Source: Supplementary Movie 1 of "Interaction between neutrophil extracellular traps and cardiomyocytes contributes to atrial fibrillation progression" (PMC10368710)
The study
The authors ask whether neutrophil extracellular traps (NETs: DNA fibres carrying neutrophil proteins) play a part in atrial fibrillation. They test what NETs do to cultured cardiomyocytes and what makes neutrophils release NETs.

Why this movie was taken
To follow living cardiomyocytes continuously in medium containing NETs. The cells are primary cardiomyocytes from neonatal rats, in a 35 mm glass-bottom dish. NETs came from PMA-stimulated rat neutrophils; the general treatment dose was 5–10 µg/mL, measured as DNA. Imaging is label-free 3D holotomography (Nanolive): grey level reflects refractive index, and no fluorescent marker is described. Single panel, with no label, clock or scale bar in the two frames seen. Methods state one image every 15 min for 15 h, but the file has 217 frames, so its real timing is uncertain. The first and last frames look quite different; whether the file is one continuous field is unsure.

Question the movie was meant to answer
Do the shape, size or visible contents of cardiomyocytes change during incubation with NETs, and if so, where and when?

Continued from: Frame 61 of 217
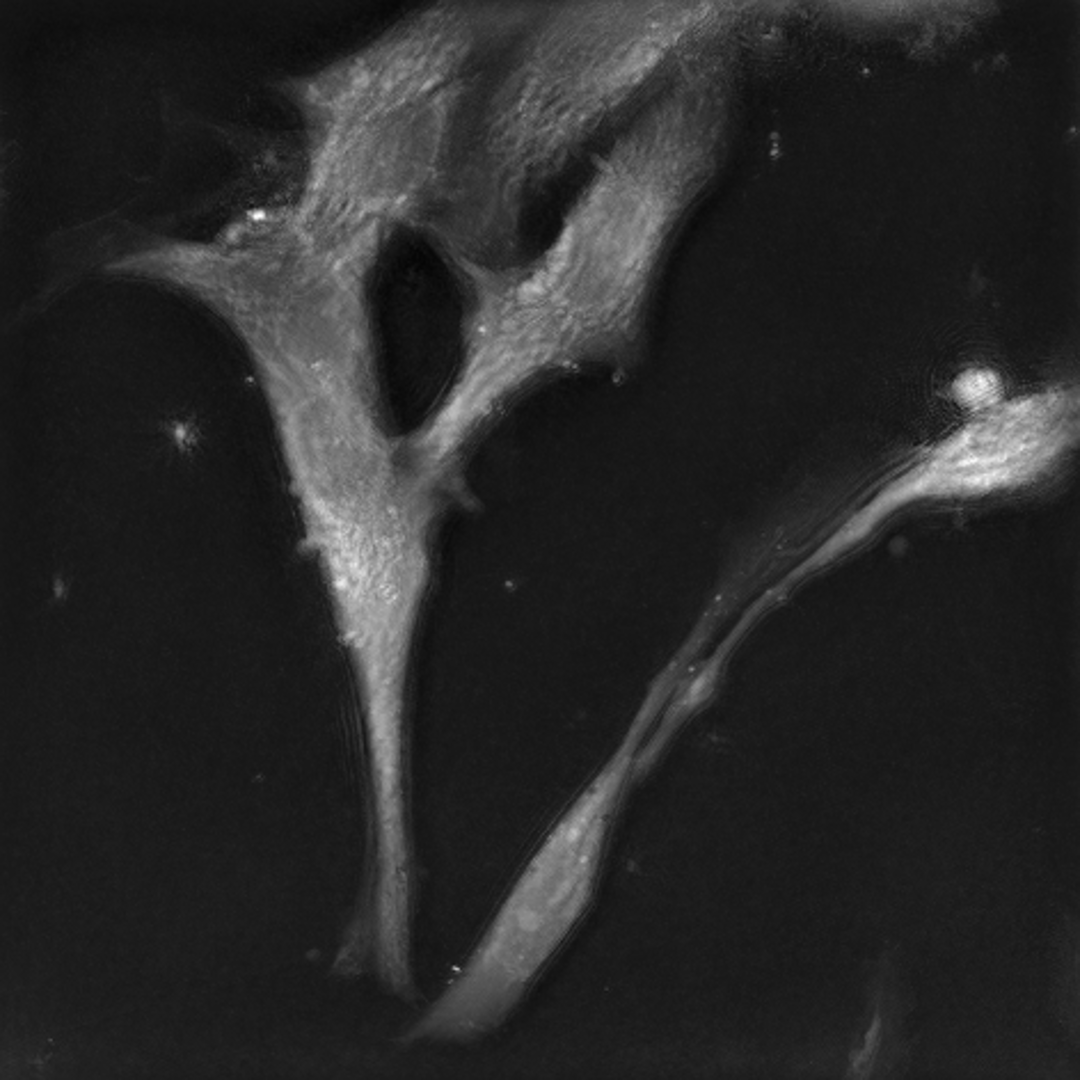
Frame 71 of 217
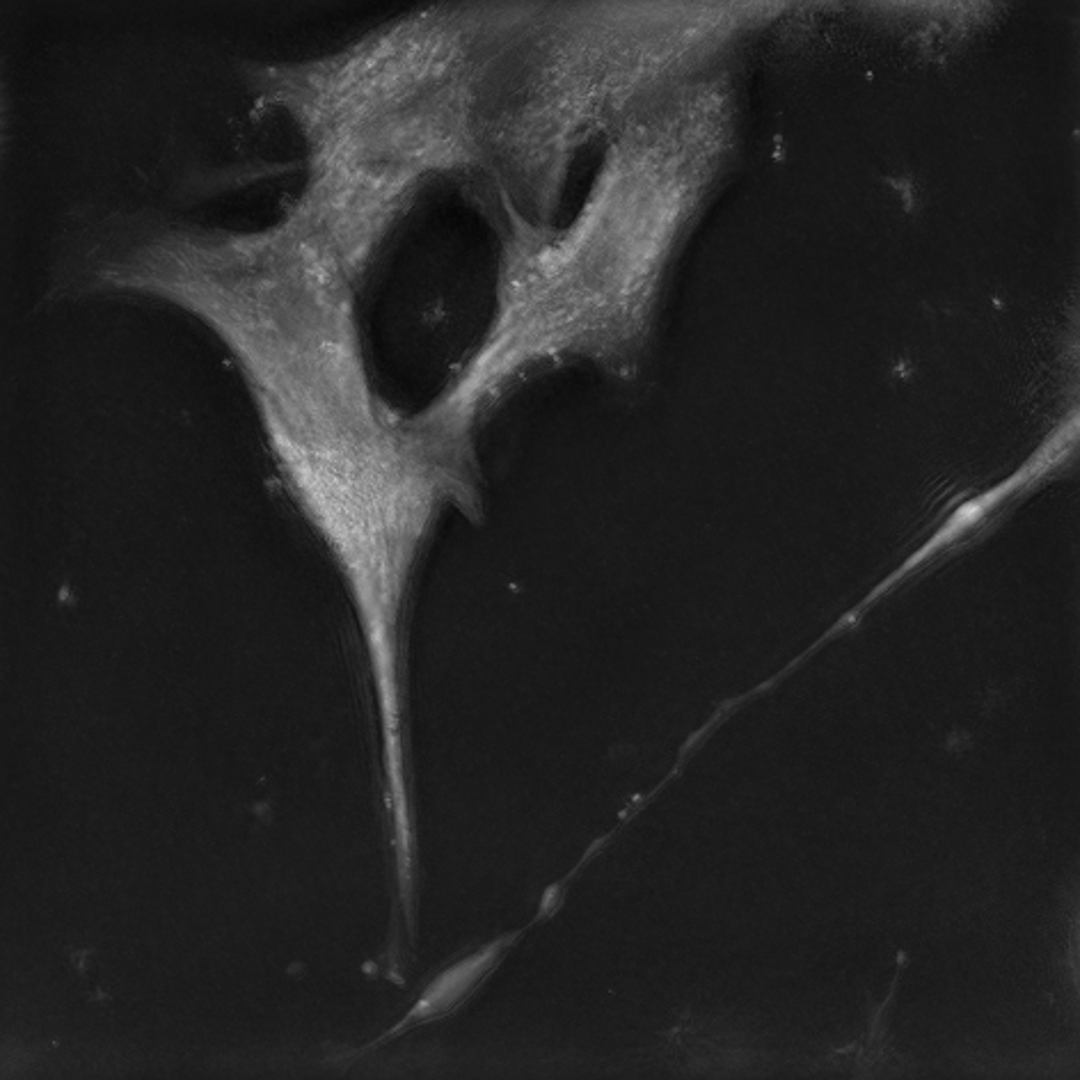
The migrating cell reverses a third time, leading with a new front beside the slender cell. A thin lamella widens into a triangle along that cell's flank through frame 66, while the migrating cell's body still lags near the central cell's foot. Between 66 and 68 the body shoots toward the slender cell's thick body, and by 71 both bodies have left the field. Slow spreading then a jump suggests stick-slip crawling: the front gains adhesions before actomyosin tension frees the rear.

A long beaded thread remains, carrying a spindle-shaped swelling that slides outward to the far tip by 70 and turns back at 71, so cytoplasm moves both ways along it. It could be the slender cell's stretched process, the migrant's tail, or both; the beads probably hold residual cytoplasm, and alone don't indicate degeneration.

The central cell's arm keeps thinning and its foot sheet shrinks to a small remnant, yet the tip stays anchored as the body broadens above. The inner opening widens by 71, and gaps clear where the oval cell's granules lay. This fits tension-driven remodelling; no lysis is visible in the network.

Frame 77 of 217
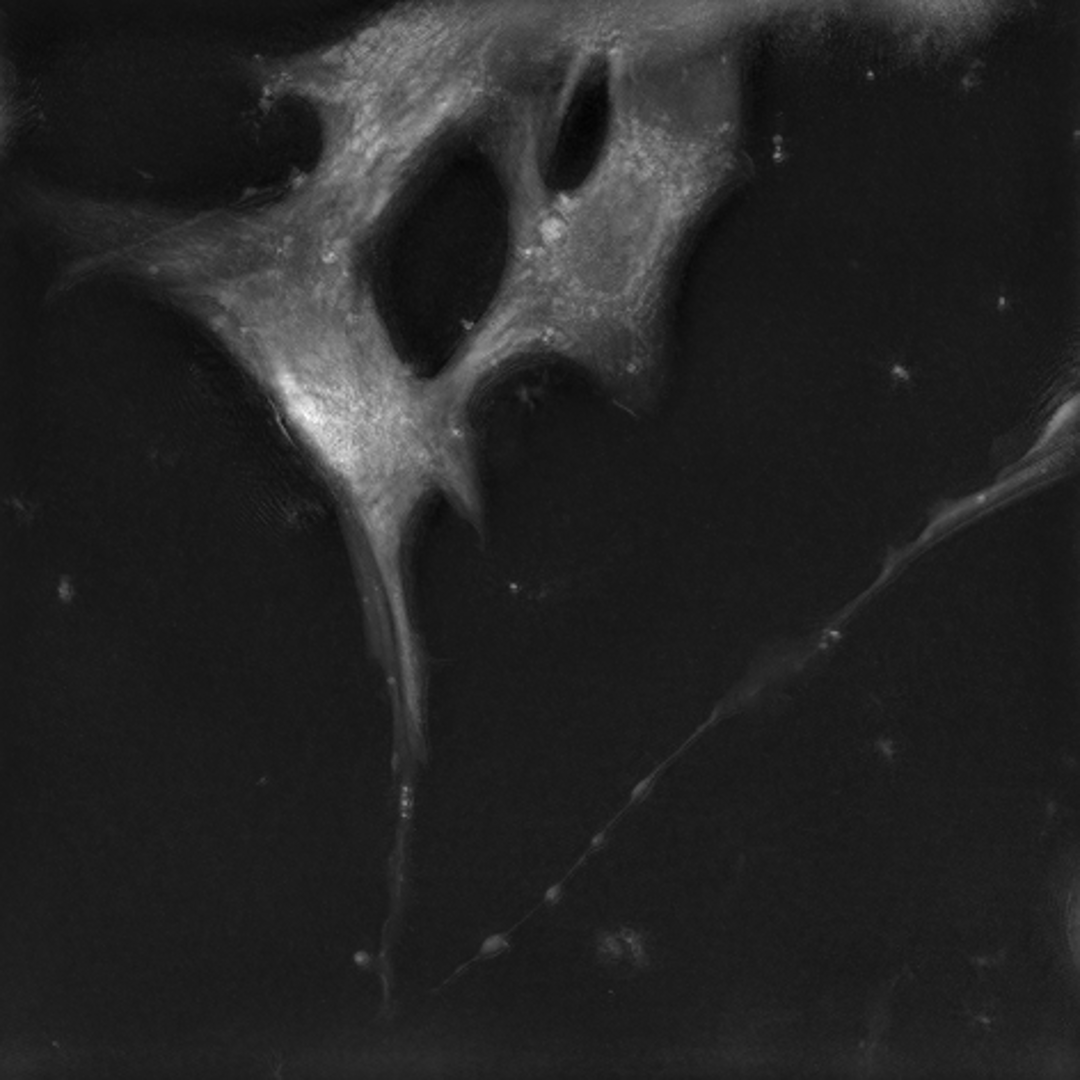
Both long processes are drawing their contents back toward their cell bodies while their thinnest parts stay anchored. On the beaded thread, the spindle-shaped swelling travels from the far end toward the thick body, advancing stepwise through frame 74, faster by 75, and merging near the body by 77. It is therefore a mobile packet of cytoplasm, probably moved by actomyosin contraction or motor transport along microtubules; the small beads left behind fit the earlier idea of residual cytoplasm.

The central cell's arm empties the same way: its thick part now ends halfway down, leaving a faint strand with a few granules, while dense material gathers along the cell's outer flank. Retraction with incomplete release of adhesions explains this better than lysis.

The last strand across the upper-left gap thins, swings toward the left arm and is lost by 77, leaving that gap open. The cell on the inner opening's far side now shows an intact nuclear outline beside a compact, dense inclusion, possibly lipid or a lysosome.

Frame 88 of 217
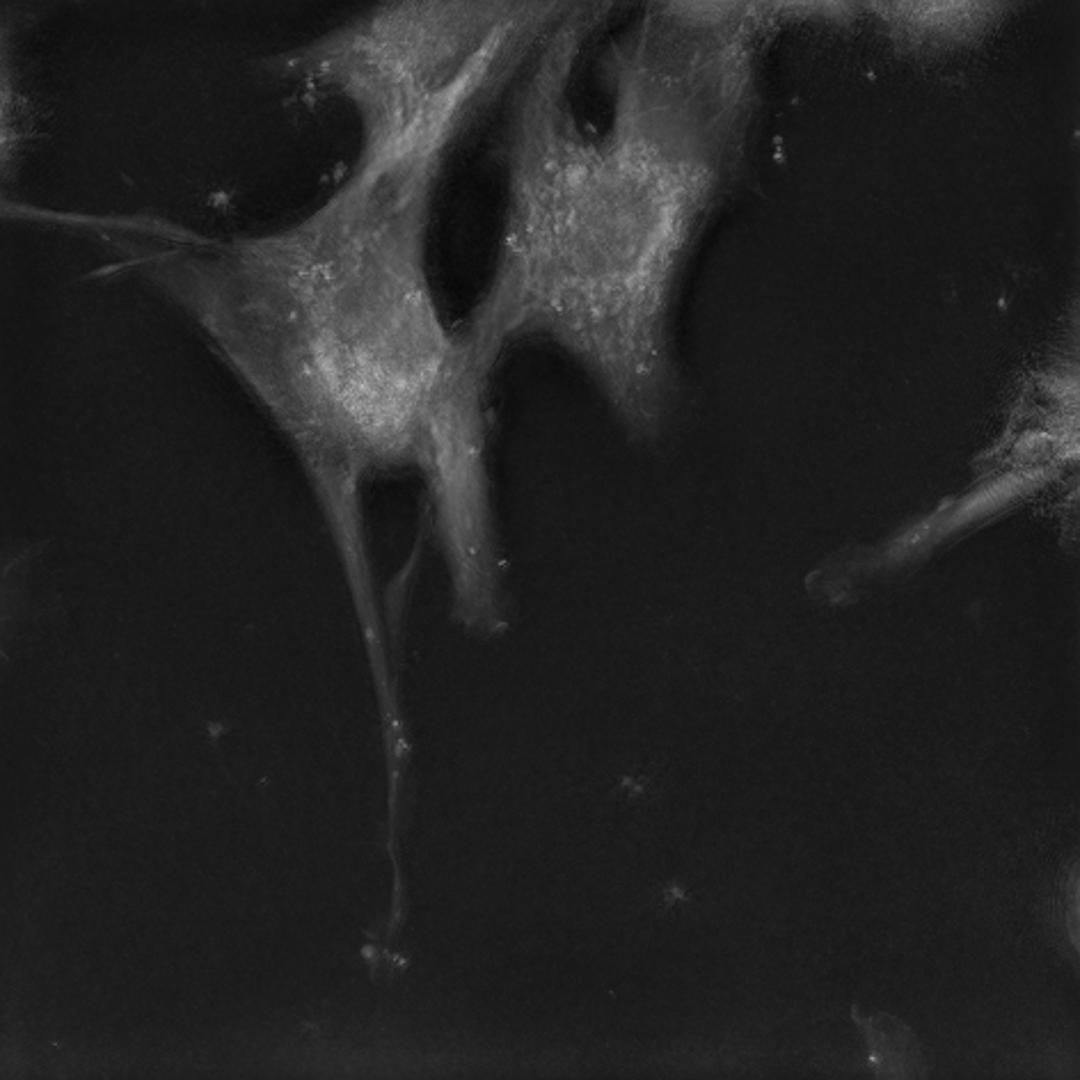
The central "cell" now looks like two cells lying side by side, whose processes separate as their loads change. Two pale ovals, probably nuclei, become clear by frames 86–88: one in the flatter left part, the other within the dense part. The old arm is double-stranded at 79–81 and splits near the body from about 83; its main cord runs into the left part, while the thinner strand hangs from the dense part's side, its far tip still anchored among granules. Meanwhile the short side spur lengthens steadily into a broad, blunt-ended process of the dense cell, probably by actin assembly and fresh adhesions, and dense cytoplasm moves from the outer flank to the middle, consistent with tension redistributing. The left arm also narrows to a cord, and the inner opening shrinks, reversing its earlier widening.

The beaded thread loses its far anchor by 79. Its swelling travels outward again through 81–82, then the thread folds and shortens, leaving a stubby process beside a rough-textured cell body by 88.

The right-hand network cell shows more compact perinuclear granules, perhaps mitochondria or lysosomes, and its large inclusion becomes indistinct; focus could contribute. Neither network cell shows lysis, so NET injury remains unproven.

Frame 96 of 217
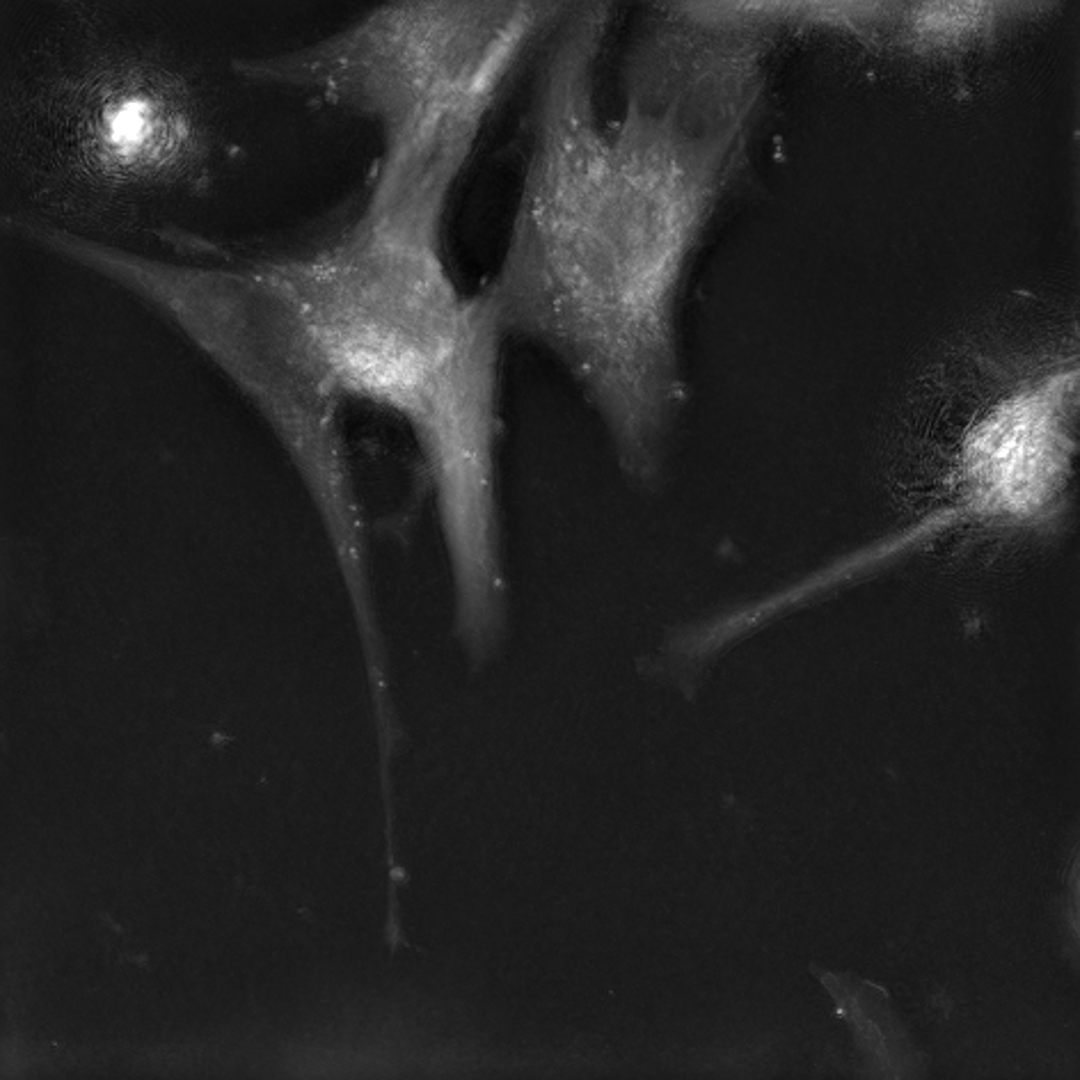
The two joined central cells redistribute their contents, and the left one partly reverses its retraction. Its triangular body, with a pale nucleus clear from 92, sends granules into the upper part of the old arm, while the left arm's base widens from a cord into a long taper as its fine side filament withdraws by 96. The side strand that linked the old arm to the dense cell's process gives way at 95–96, leaving faint remnants near the process, and the granules at the arm's anchored tip mostly disperse. In the dense cell, a second oval, clearly outlined at 92, is probably its own intact nucleus. The notch between the arm and the new process deepens and the dense cytoplasm above compacts, probably as actomyosin tension redistributes between anchors. The right-hand network cell also lengthens its lower process.

The stubby process re-extends steadily and gains a small foot by 95–96, so its folding was not terminal. Its attached body becomes dense and rounded, perhaps contracted and thick, though injury or an overlying cell is possible.

A very dense round body enters above the left arm from 95, possibly a detached, dying or mitotic cell. The network shows no lysis.

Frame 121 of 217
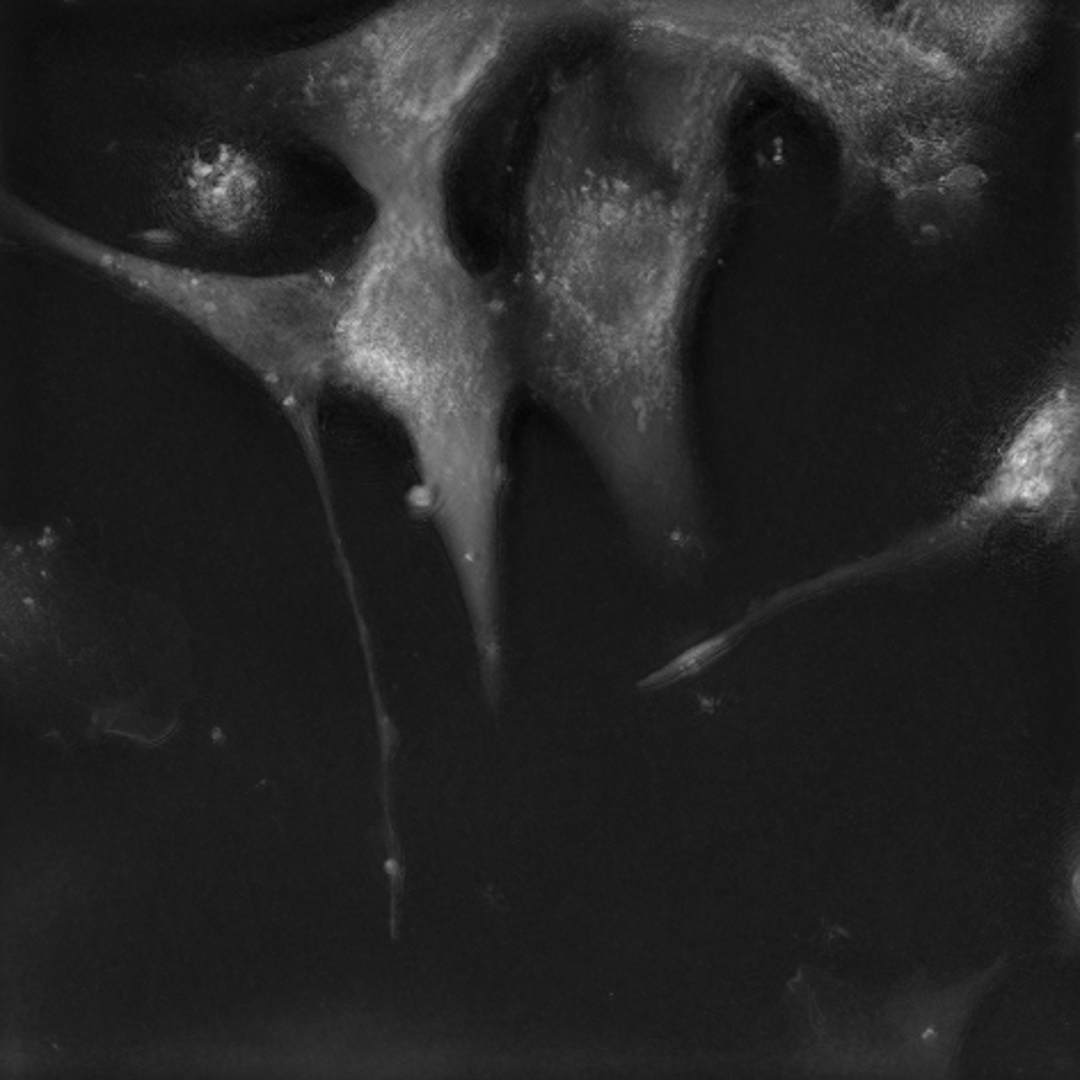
The two joined central cells become sharply distinct and pull on separate anchors. By 109 a sharp edge divides the left triangular cell, with its pale nucleus, from the dense cell, which has its own nuclear outline; the thin arm belongs to the left cell, the broad process to its dense neighbour.

The arm's refilling reverses, leaving a thread with its tip still anchored. The blunt process sharpens and lengthens, suggesting traction against a lasting anchor. Remnant strands between them collapse onto its flank by 104 as a small round body; a bridge from the arm touches it at 109 but is lost by 113.

The dense round body above the left arm dims within one frame, between 101 and 102, when the diffraction rings around it weaken and coarse granules come into view. So abrupt a change fits settling into focus at least as well as sudden loss of contents, so it does not by itself show death. The right-hand network cell extends a broad lower lamella around an intact nucleus, and a granular cell spreads in beside it; neither visibly lyses.

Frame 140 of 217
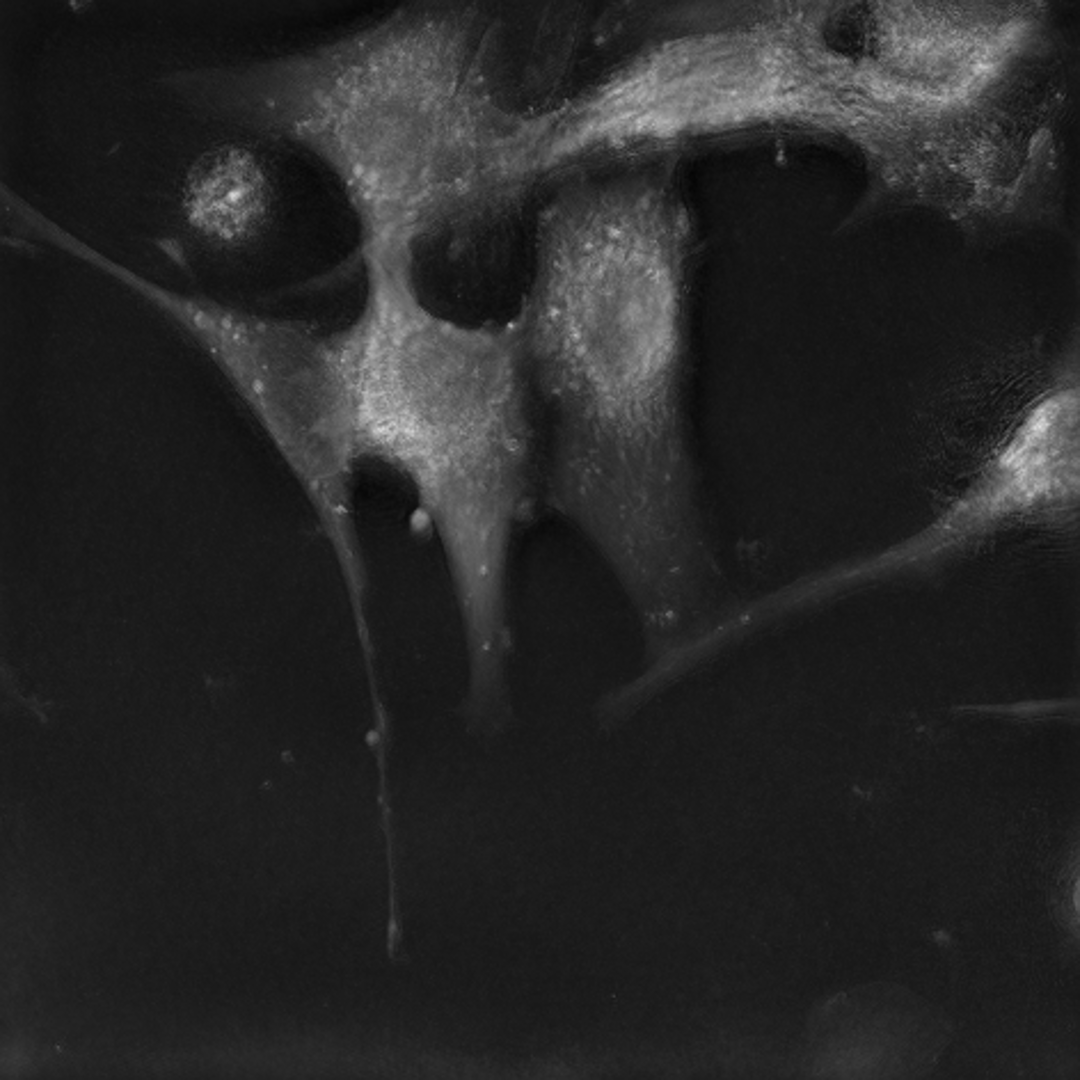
The network is being pulled into a new balance of tension, with long contacts gained rather than lost. A fibrous, dense cell, probably a cardiomyocyte with aligned myofibrils, moves in across the top of the inner opening; by 127–131 it forms a continuous arch with the upper-left cell. Its body then thickens, while its tapered end slides down that cell to cross its neck by 135–140. The two joined central cells shift away from those upper neighbours. Their neck narrows, while the dense cell broadens and its edge draws into a concave arc against the right-hand network cell, as expected of a loaded contact. Both processes keep their tips anchored, so their bases move toward them; the dense cell's process gains a foot.

On the thin arm, a bead moves toward the body after 131, probably by retrograde transport or contraction. The right-hand network cell lengthens to touch the stubby process by 131 and stays joined, though electrical coupling isn't shown.

The coarse round body persists without spreading or bursting. Another cell enters at the left and leaves again. No network cell lyses.

